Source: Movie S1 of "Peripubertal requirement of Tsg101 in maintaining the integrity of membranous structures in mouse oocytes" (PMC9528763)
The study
The authors delete Tsg101, a component of the ESCRT-I membrane-trafficking complex, only in oocytes by crossing Tsg101 floxed mice with Zp3-cre mice. They compare oocytes from deleted (d/d) and floxed control (f/f) females of different ages.

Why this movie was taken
It is the control recording for the youngest age group (Group I, prepubertal females, 21 to 27 days old), genotype Tsg101 f/f, without deletion. Females were primed with the hormone PMSG. Fully grown oocytes at the germinal vesicle (GV) stage were collected, stripped of cumulus cells and cultured in M16 medium. The view is a single transmitted-light field with no fluorescent marker. A JuLI time-lapse microscope took images automatically at 1 h intervals; the methods give 12 h from the GV stage, but the file seems to hold about 18 distinct images, so the exact span is unsure. No clock or scale bar is visible in the two frames checked. The frames carry no genotype label, so identification rests on the caption.

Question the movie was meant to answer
How do the appearance and stage of control oocytes from prepubertal females change, if at all, during culture?

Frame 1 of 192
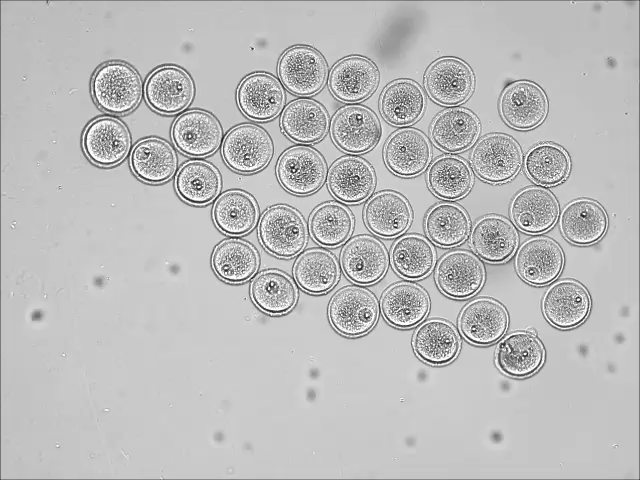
These are about forty fully grown mouse oocytes, nearly all still arrested in prophase of the first meiosis. In most, a round nucleolus is visible, and in those in best focus it sits inside the clear germinal vesicle, the intact oocyte nucleus, often off-centre. No polar body can be identified with confidence. Each cell has granular cytoplasm rich in organelles and fills most of its zona pellucida, the glycoprotein coat seen as a pale ring; the cumulus cells are gone.

In the follicle, somatic cells supply cGMP, which protects oocyte cAMP from breakdown and so holds CDK1 inactive. From other work, isolation removes that brake: without an added inhibitor, CDK1 activates and the germinal vesicle usually breaks down within a few hours. A spindle then forms, and many oocytes extrude a first polar body by about 8–12 h. PMSG priming and full growth should make most of these cells competent to do so.

Tsg101, which acts in ESCRT-I sorting of endosomal cargo, should be intact here, so the movie provides the baseline for judging deletion. One oocyte at the group's edge has dark, uneven cytoplasm and may already be compromised; in another, no nucleus is clear, possibly because of focus.

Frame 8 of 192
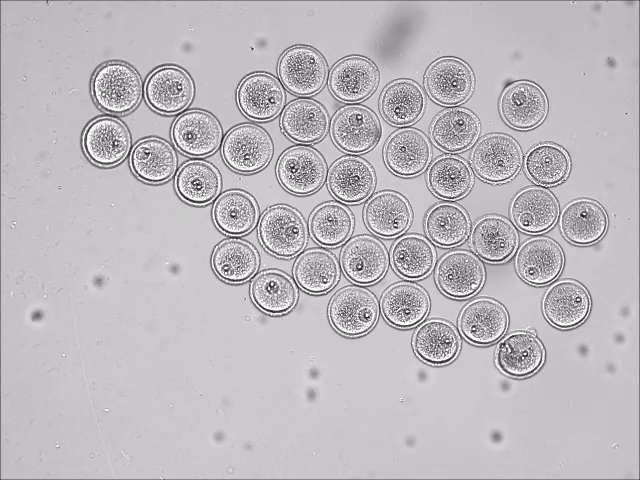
The oocytes are still seen at the same instant of prophase arrest, because these frames repeat a single capture and no biological time passes between them. The nucleoli, germinal vesicle outlines and even the cytoplasmic granules therefore hold exactly the same places, and no polar body has appeared. The slight differences between the frames come from video compression.

This stillness says nothing about how firmly the arrest is held. Living cytoplasm would normally shift its granules at least slightly over an hour, and the file holds only 14 distinct images in 192 frames. CDK1 activity may already be rising inside these cells, but nothing here can show it; in other work, denuded mouse oocytes freed from a meiotic inhibitor lose the germinal vesicle after about 1 h (PMC10239409). The first informative sign would be loss of the nucleolus and nuclear outline, which marks germinal vesicle breakdown.

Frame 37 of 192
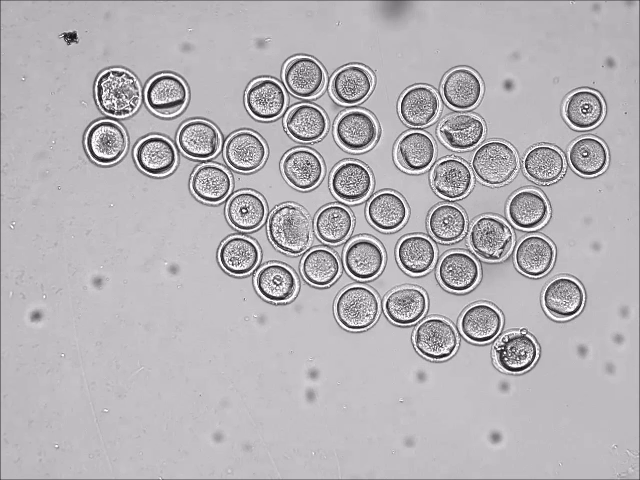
Most oocytes have resumed meiosis: nucleoli and nuclear outlines have disappeared from all but about half a dozen cells, indicating germinal vesicle breakdown. Neighbours with a sharp nucleolus argue against focus alone explaining the loss. It all happens between two successive images, because the first is simply held until now; the step is about 1 h if it is one capture interval, or up to 3 h if the hold is real time. Probably CDK1 has disassembled the lamina and nucleoli, and chromosomes are condensing for spindle assembly. Cells that keep a nucleolus are either slower or less competent.

The oocytes have also shrunk and detached from the zona, widening the perivitelline space, while the zonae have narrowed by roughly a tenth. In other work, oocyte size is set by tight zona attachment until ovulation is triggered, and isolated oocytes switch on their own volume control within 1–2 h (PMC5429605). Zona narrowing and creased surfaces also suggest water loss, perhaps from evaporating medium. These gaps are not polar bodies; none is convincing yet.

The oocyte that lacked a clear nucleus at the start now has crenated cytoplasm held to the zona by strands, as if it shrank while still attached; whether it will recover is unclear.

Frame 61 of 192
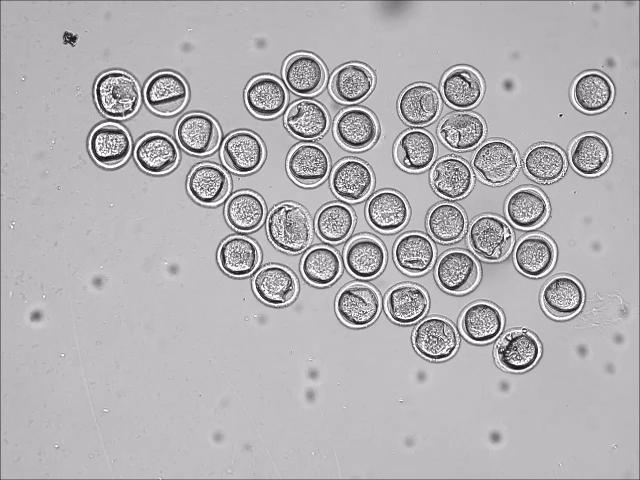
The last arrested oocytes have now left prophase, so germinal vesicle breakdown looks essentially complete. All of the half dozen cells that still held a nucleolus lost it early in this interval, within about an hour if captures are hourly, while their cytoplasmic granules stayed sharp. These cells were therefore slow rather than incompetent, perhaps reaching the CDK1 threshold later. Chromosomes and spindles are probably assembling, but without a marker they cannot be seen.

Meanwhile many oocytes deform inside their round zonae: more cells have flat faces, notches or folds, and gaps deepen beside them. Further water loss is an unlikely driver, because neither the zonae nor the cells that stay round become any smaller. In other mouse work, Arp2/3-driven cortical actin removes myosin II and lowers cortical tension during meiosis I (PMC4725770), which could let a cell that has already shrunk buckle. The clear compartments beside flat faces look like empty space, and no polar body is convincing, as expected this early.

The crenated oocyte has drawn part of its contents into a denser lump.

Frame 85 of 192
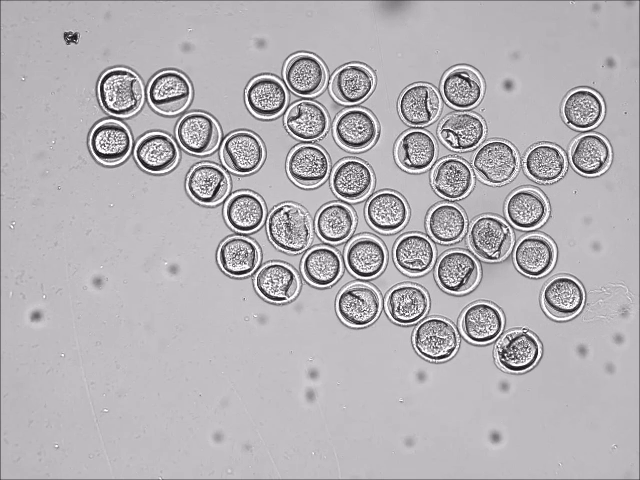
The oocytes are most likely still in meiosis I: no nucleolus or nuclear outline has returned, and no polar body is convincing. If captures are hourly, roughly 5 h have passed, or 7 h if the long hold of the first image is real time, so a spindle could still be assembling or moving toward the cortex before anaphase.

Cell shape is not simply collapsing further. Several oocytes that were notched or flattened have become rounder, while others keep their folds and one has changed a curved indentation into a steep flat face. A cortex reorganizing its actomyosin could smooth the surface, but rotation inside the zona could also hide a flat face. Cells that stayed round keep the same size, so neither continuous water loss nor volume recovery is likely to drive these shapes.

In a few cells dark granules look more concentrated centrally. In other mouse oocytes, mitochondria accumulate around the meiosis I spindle (PMC11095938), but folding or focus could also produce this.

The crenated oocyte at the far end of the group has merged its lump and strands into one notched granular mass, which points to recovery rather than breakdown.

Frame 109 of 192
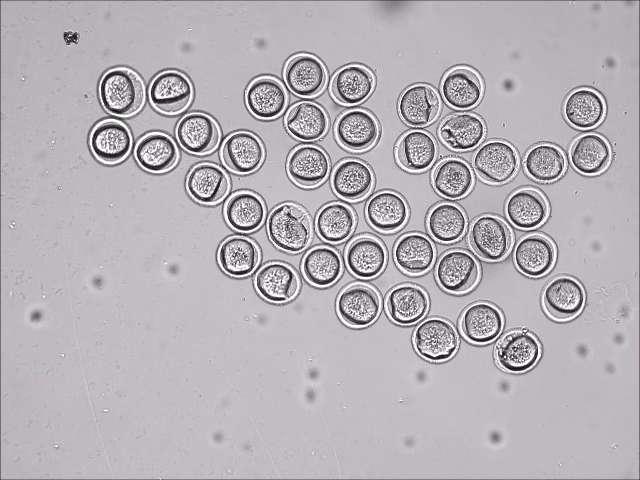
The oocytes appear to be relaxing into smoother shapes while probably still in meiosis I, since no polar body is convincing after roughly 7–9 h, if captures are hourly. Folds and ragged faces fade gradually, and many distorted cells become oval or gently flattened. Wide perivitelline gaps remain and cells that were round keep their size, so large volume recovery is unlikely to be the main cause. Pointed corners and fine strands that seemed to tie some surfaces to the zona have disappeared, so these oocytes may be releasing attachments and letting cortical tension pull the surface smooth. Cortical actomyosin remodelling could contribute, and rotation could hide some folds.

The change is uneven: several oocytes keep a notch, cusp or jagged edge, one large oocyte still has strands reaching its zona, and the dark, uneven one remains abnormal. The once crenated oocyte at the far end of the group has become a smooth oval, so it has recovered its shape rather than degenerated. A faintly textured compartment beside it lacks a clear boundary and cannot be called a polar body.

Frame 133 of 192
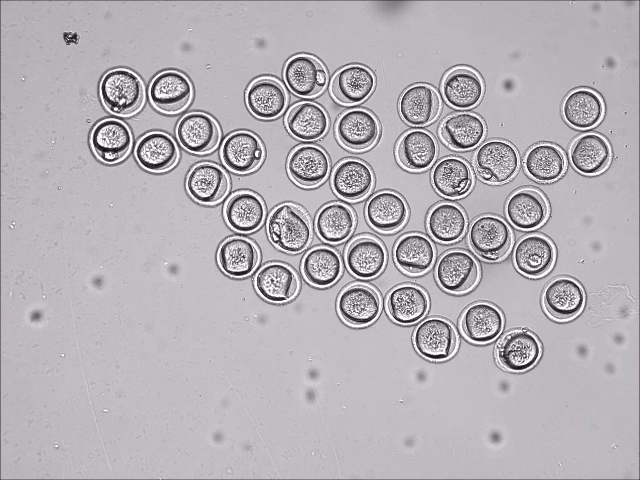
The first oocytes are now completing meiosis I, about 9–11 h in if captures are hourly, depending on how long the first image was really held. Other denuded mouse oocytes finished extrusion at about 8.6 h, roughly 7.6 h after germinal vesicle breakdown (PMC10239409). Nine of the 43 show a small, clear, often lobed body at the oocyte edge that was absent before, most likely the first polar body. One oocyte starts to form it early in the interval, and the other eight appear within about the last hour, so anaphase onset is fairly clustered.

Underneath, APC/C has probably triggered cyclin B and securin destruction, letting separase part the homologous chromosomes at a spindle near the cortex. Division there expels one set while the oocyte keeps nearly all its cytoplasm. In one cell the body overlies the cytoplasm as a ring, more likely a polar body seen face-on than a re-formed nucleus; others may be hidden the same way.

The earliest is the once crenated oocyte, so its collapse did not prevent division. Several oocytes without a polar body also lose jagged edges, while the dark, uneven one stays abnormal.

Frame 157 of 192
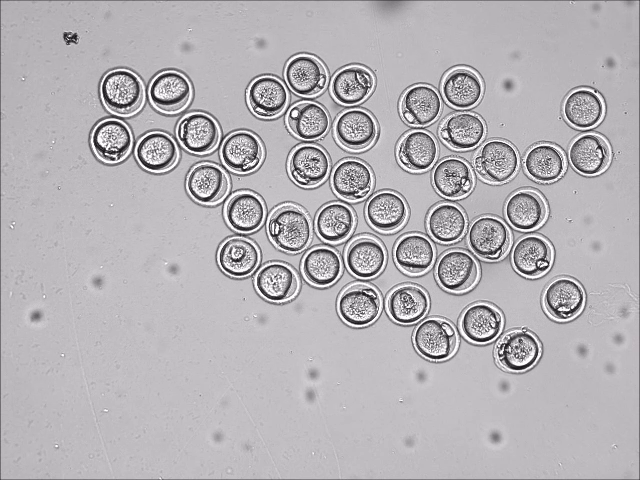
Anaphase I and first polar body extrusion have now spread through most of the cohort: about 26 of the 43 oocytes have shown a candidate polar body, up from nine. If captures are hourly, roughly a dozen appeared within the first hour and only about five in the next. The remaining cells may be later, still held by the spindle checkpoint, less competent, or hiding a polar body out of view.

Several flat-faced or angular oocytes rounded as they divided, probably through cortical actomyosin remodelling, while a number of undivided cells keep flat faces. The ring seen over one oocyte's cytoplasm has become a lobed body at its edge, and another oocyte's edge body has moved over its face. Rotation explains both and supports calling them polar bodies. The earliest polar body, on the once crenated oocyte, flattens and is no longer distinct, perhaps through rotation or breakdown.

Divided oocytes show no re-formed nucleus, so most are probably heading for metaphase II arrest. Whether Tsg101-dependent ESCRT machinery acts in abscission, as in other cells, cannot be seen. The dark, uneven oocyte remains abnormal.

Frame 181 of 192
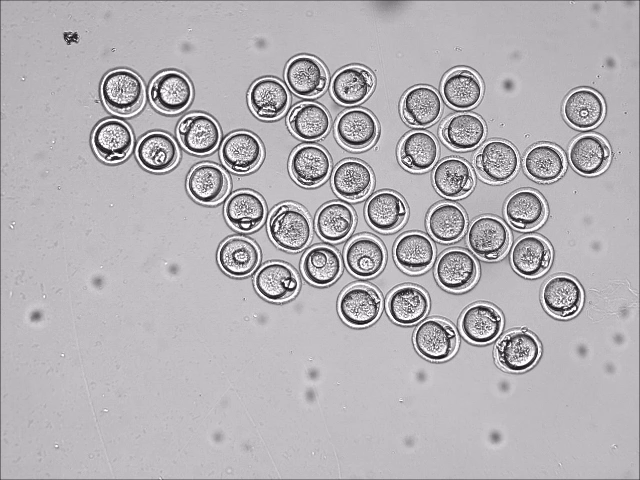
The slower oocytes are now completing meiosis I, roughly 13–15 h in if captures are hourly. About ten more have shown a candidate polar body, spread over two successive hours, so about 36 of the 43 oocytes have now shown one. Division is tapering off after its earlier burst, perhaps because these cells satisfied the spindle checkpoint later. They include several that were last to lose the nucleolus, so a late start may also contribute. Some had flat faces and became rounder as they divided, again suggesting cortical remodelling.

Several new bodies lie over the cytoplasm as rings. They appear in cells that had shown no polar body, so a face-on polar body is more likely than a re-formed nucleus, although the smoothest ring and one tiny one remain uncertain.

Older polar bodies are changing too: one rounded bleb now lies as a flattened band against the zona, and a few others are harder to see, probably through flattening or rotation. About half a dozen oocytes still show none, and the dark, uneven oocyte cannot be scored. Most divided cells look intact, consistent with metaphase II arrest, though the spindle is invisible.

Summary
Fully grown oocytes rest in prophase because follicle cells keep their cAMP high and CDK1 inactive; isolation removes this brake. The movie shows 43 oocytes resuming meiosis in 14 distinct images. Times assume hourly captures, and each range reflects a first image that is held for three steps. At the start, nearly all held a nucleolus, often within a visible germinal vesicle. By the next image (frame 37, about 1–3 h) all but half a dozen had lost it, and the rest followed within roughly another hour. The oocytes also shrank from their zonae in that first step, and many creased, then smoothed, without shrinking further. Probably a spindle was assembling and moving to the cortex, but nothing here shows it. Around 9–11 h (frame 133) nine oocytes carried a candidate first polar body. A burst raised this to about 26 two hours later, and about 36 had shown one by 13–15 h (frame 181). Most probably then entered metaphase II arrest. About half a dozen showed no polar body, and one dark, uneven oocyte stayed abnormal throughout.

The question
The movie answers this largely clearly. The oocytes change from GV stage (frame 1), through germinal vesicle breakdown (frames 37–61) and a long interval without a nucleus or polar body (frames 85–109), to first polar body extrusion (frames 133–181). Their appearance changes too: they shrink, crease, then smooth. Stages inside meiosis I and metaphase II arrest are inferred, because no spindle or chromosome is marked. Polar body counts are approximate, since bodies can be hidden or seen face-on, and exact timing depends on the assumed interval. The order fits other denuded mouse oocytes, which lost the germinal vesicle at about 1 h and divided at about 8.6 h (PMC10239409); that supports, but does not prove, reading the held first image as one capture. The genotype rests on the caption, and this field alone cannot show effects of age or Tsg101 deletion.

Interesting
1. Zonae narrowed by roughly a tenth in the first step, then kept their size, while the oocytes pulled away; one crenated oocyte recovered and divided first. The change is clear; its cause is not. Zonae also narrowed, by about 4%, in the older Tsg101-deleted recording, where most oocytes still kept a nucleolus, so narrowing need not depend on germinal vesicle breakdown. That favours a culture effect such as water loss, with zona detachment adding to the gap. Test with osmolality control under oil and volume measurement.

2. Division order may reflect earlier state. Of six cells that were clearly late to lose the nucleolus, none showed a polar body before frame 157 and one never did. Of six oocytes that looked larger, jagged or attached to the zona at frame 37, five were among the first nine to divide and the sixth followed within about an hour or two. This could mean earlier CDK1 activation or different adhesion. Confidence is modest: cells are few and the groups were picked after seeing the outcome. Test by tracking single cells with a CDK1 or cyclin B reporter at short intervals.

3. Some polar bodies changed from rounded blebs to flattened bands against the zona, and the earliest was no longer distinct about three hours after it appeared. Moderately likely, though rotation could mimic it. It could reflect spreading or early degeneration. Test with membrane and DNA dyes, viability markers and three-dimensional imaging.

